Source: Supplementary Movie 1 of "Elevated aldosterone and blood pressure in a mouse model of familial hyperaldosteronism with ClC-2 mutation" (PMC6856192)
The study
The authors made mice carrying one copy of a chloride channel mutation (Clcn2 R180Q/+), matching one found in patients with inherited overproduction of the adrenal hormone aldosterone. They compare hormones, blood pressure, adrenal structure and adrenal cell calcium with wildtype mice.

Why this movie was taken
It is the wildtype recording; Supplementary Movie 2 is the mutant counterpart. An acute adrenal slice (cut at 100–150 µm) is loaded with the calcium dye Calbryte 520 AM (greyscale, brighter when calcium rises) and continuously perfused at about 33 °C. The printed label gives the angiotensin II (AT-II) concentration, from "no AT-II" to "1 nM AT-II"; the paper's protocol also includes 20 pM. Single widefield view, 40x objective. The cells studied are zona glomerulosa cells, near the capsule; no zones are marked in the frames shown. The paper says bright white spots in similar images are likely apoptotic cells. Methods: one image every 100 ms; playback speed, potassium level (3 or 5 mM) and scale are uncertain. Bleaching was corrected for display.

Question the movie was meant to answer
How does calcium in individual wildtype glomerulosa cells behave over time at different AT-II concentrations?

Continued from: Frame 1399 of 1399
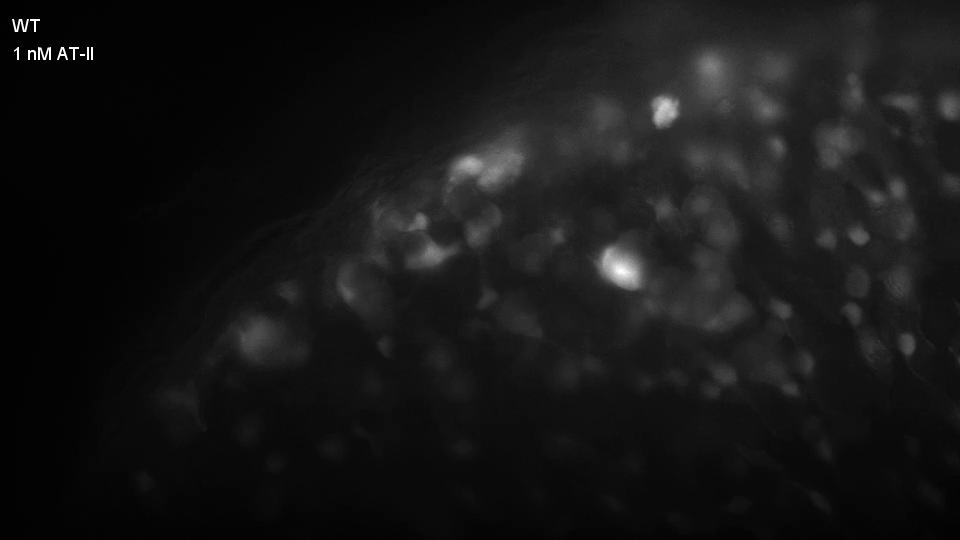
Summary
Zona glomerulosa cells make aldosterone when their calcium rises. From other work, potassium channels hold them near a negative voltage, and angiotensin II, through AT1 receptors, drives voltage spikes that admit calcium through Cav3 channels (PMC7125102). Without hormone (frame 1 to 526), rounded cluster cells stayed dim; the clear transients came from a flattened capsular profile (139–160), a streaked cell at the inner capsule edge (184–250 and 427–502) and a few compact or angular cells, probably not glomerulosa. In 20 pM (from 529), a few cluster cells made brief rises (583, 685–735, 775–895), some built up slowly, and repeated flashes appeared late (900–1000). In 1 nM (from 1003), spiking spread widely after roughly 70–130 frames, each cell on its own schedule, and continued to the end. The focus jumped at 700 and drifted earlier, overall brightness roughly halved, and two probably dying bodies saturated, so slow changes are a rougher guide to calcium than brief spikes.

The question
Largely answered for this slice. Wildtype cells were quiet at baseline, sparsely active in 20 pM and repeatedly spiking in 1 nM: about 50 sites fired three or more brief rises in 1 nM, and only three of those sites had done so in 20 pM. This matches other mouse slices, where few signals occur at rest and spike bursts become more common with dose (PMC7125102). Site counts are approximate, because some sites share a cell or include focus noise. Brief one-cell spikes cannot come from focus drift, but dose still rose with time and there was no washout or vehicle control. True spike rate and duration remain unresolved, since only every third frame was examined and the time per movie frame is uncertain. In Supplementary Movie 2 the same counting also shows a quiet start and a strong rise in 1 nM. One slice of each genotype, with different brightness and length, cannot show or exclude a mutant effect; per-cell traces from many slices are needed.

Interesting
First, the streaked cell at the inner capsule edge signalled twice without hormone, once abruptly and once over about fifty frames. It might be a capsular, stromal or vascular cell with its own store release. The recurrence is certain, its identity is not. Lineage reporters or post-stained markers, with store depletion or calcium-channel block, would test this.

Second, cluster cells spiked largely independently. Beyond about one cell's distance their brief rises were almost uncorrelated, and the weak link between adjacent sites could be shared blur. Other work finds coordination within rosettes (PMC7125102) that depends little on gap junctions (PMC11775451). The coarse sampling here could hide it. Traces at the full 100 ms rate, with adherens-junction disruption, would help.

Third, some cells went from separate spikes to a raised plateau, such as the one beside the streaked cell (919–1000) and several in 1 nM. Spikes may fuse when entry outruns clearance, or the cells may be overloaded. Moderate to low confidence; hormone washout with a death dye would distinguish them. Relatedly, a cell beside the long-saturated body brightened stepwise (736–910), perhaps through damage or ATP released by its dying neighbour; laser ablation and apyrase would test this.

